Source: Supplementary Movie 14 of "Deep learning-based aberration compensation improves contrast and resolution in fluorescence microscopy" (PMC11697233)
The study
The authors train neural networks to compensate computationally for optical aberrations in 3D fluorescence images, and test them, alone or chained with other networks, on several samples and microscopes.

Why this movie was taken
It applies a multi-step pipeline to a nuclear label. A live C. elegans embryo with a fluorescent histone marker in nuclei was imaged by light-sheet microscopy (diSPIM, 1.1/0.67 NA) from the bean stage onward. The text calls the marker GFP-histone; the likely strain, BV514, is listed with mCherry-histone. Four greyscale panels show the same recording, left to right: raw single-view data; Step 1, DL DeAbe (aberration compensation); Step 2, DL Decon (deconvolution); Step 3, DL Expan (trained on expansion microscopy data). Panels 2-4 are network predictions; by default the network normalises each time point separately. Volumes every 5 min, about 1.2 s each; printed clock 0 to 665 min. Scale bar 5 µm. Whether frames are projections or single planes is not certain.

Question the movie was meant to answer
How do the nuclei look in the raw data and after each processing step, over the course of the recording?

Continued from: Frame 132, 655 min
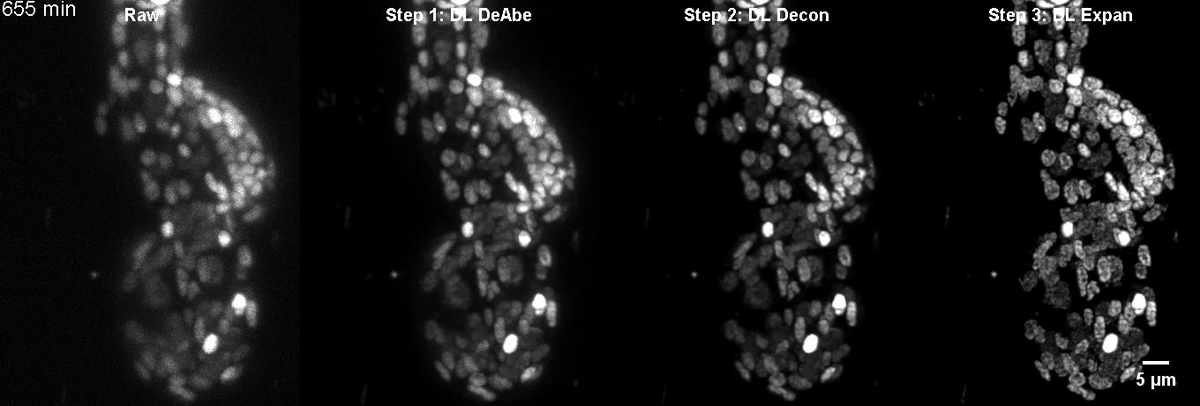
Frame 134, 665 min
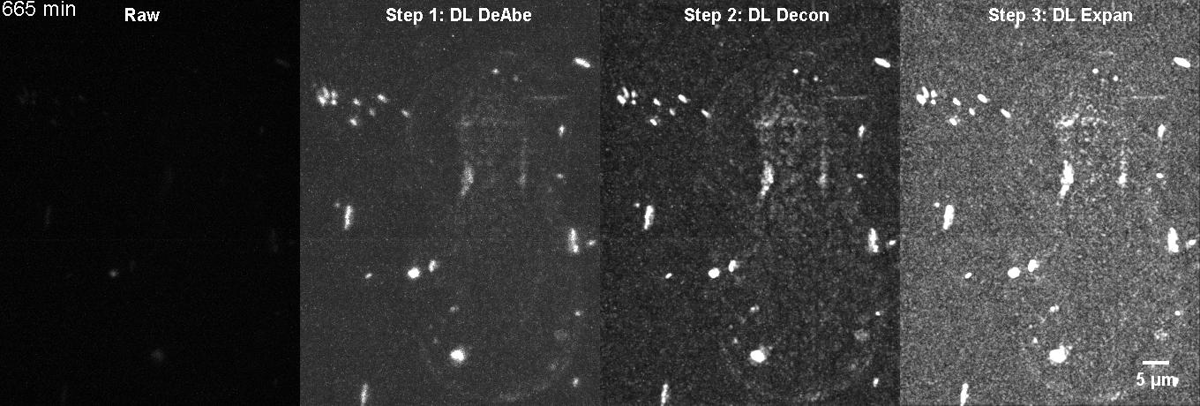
The larva has completed hatching and left the imaged volume, showing that it survived about 11 hours of imaging able to move. By 660 min the worm is no longer packed inside the egg: it forms a single slender tube, curled into a hook at one end and leaving the field at the other. Around the hook, small bright nuclei crowd together and lead into a file of a few faint ones. This could be the tapering tail with its ganglia, leaving last, but a bent or deeper stretch of body could look similar.

At 665 the raw data are nearly black, with no nuclei left. The processed panels reveal a faint oval outline, probably the empty eggshell. The bright specks are not nuclei: several sat at the same sites outside the worm at 655 and 660. They and the grainy background now look bright because, without nuclei, per-time-point normalisation amplifies residual signal and noise.

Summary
The embryo divided, folded, became motile and hatched inside a fixed eggshell, with histone marking its nuclei. At first it was a compact ovoid of round nuclei, probably before the bean stage. Condensed chromatin bars peaked around 40 min and thinned by 115 min, so proliferation probably tapered off, and nuclei became smaller and more crowded. A waist appeared from 100 min and was deepest around 140. Between 155 and 160 min the embryo rolled, revealing a cleft that was probably the first fold. In other work, epidermal actomyosin drives this elongation (PMC13072950).

After modest changes until 200 min, the arrangement changed strongly between most views from 205 min, probably because muscle was bending and rolling the body. By 340 min nuclei in some segments smeared while others stayed crisp. Slender nuclei formed files along the body from 370 min, and at least three body stretches lay side by side by 480. The nucleus-dense segment, probably the head, swapped poles repeatedly from about 410 to 645 min. The body broke out of the egg outline by 655, and no nuclei remained at 665, leaving a faint oval, probably the empty shell.

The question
The movie answers this partly. In the raw data, crowded or deep nuclei blur together (0 min), although superficial ones can be discrete (440, 640 min). Step 1 raises local contrast and separates many neighbours, Step 2 raises it further and sharpens edges, and Step 3 adds mainly fine chromatin texture and apparent outlines. This order holds while the embryo is in view. At 340 and 635 min, tissue smeared in the raw data, probably by movement, still becomes bars or textured nuclei. At 665 min, without nuclei, the networks amplify noise and specks. The movie therefore shows clearer-looking nuclei, but not whether the added detail is true, because no independent reference is shown.

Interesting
First, the dense head slid back and forth between the poles, sometimes returning to similar postures (615 and 625 min). This fits the forward and backward crawling known in late embryos (PMC9448323). Confidence is high for the pole changes, moderate for crawling. A small set of preferred packings is not supported: the 610 and 635 min arches put the head tip on opposite flanks, and flipped views match as well as real ones. Seconds-scale imaging, in normal and paralysed embryos, could test what sets the posture.

Second, a very bright pair, probably sisters from a division at 30–40 min, could be followed to 200 min, and a similar pair recurred in sparse tissue until 655. Two other bright nuclei persisted for over an hour from 80–95 min. They are probably long-lived cells with strong marker expression or compact chromatin, rather than corpses. Confidence is high for persistence to 200 min, moderate that the later pair is the same, low on identity. Lineage tracing, a second histone or DNA label, and germline, apoptosis and cell-type markers would help.

Third, slender nuclei followed the body around its bends (435, 580, 640 min), suggesting that muscle or epidermal nuclei stretch or align with elongation. Confidence is high for alignment, because raw data show it, but low for cell type. Tissue-specific nuclear markers and elongation-defective mutants could test this.

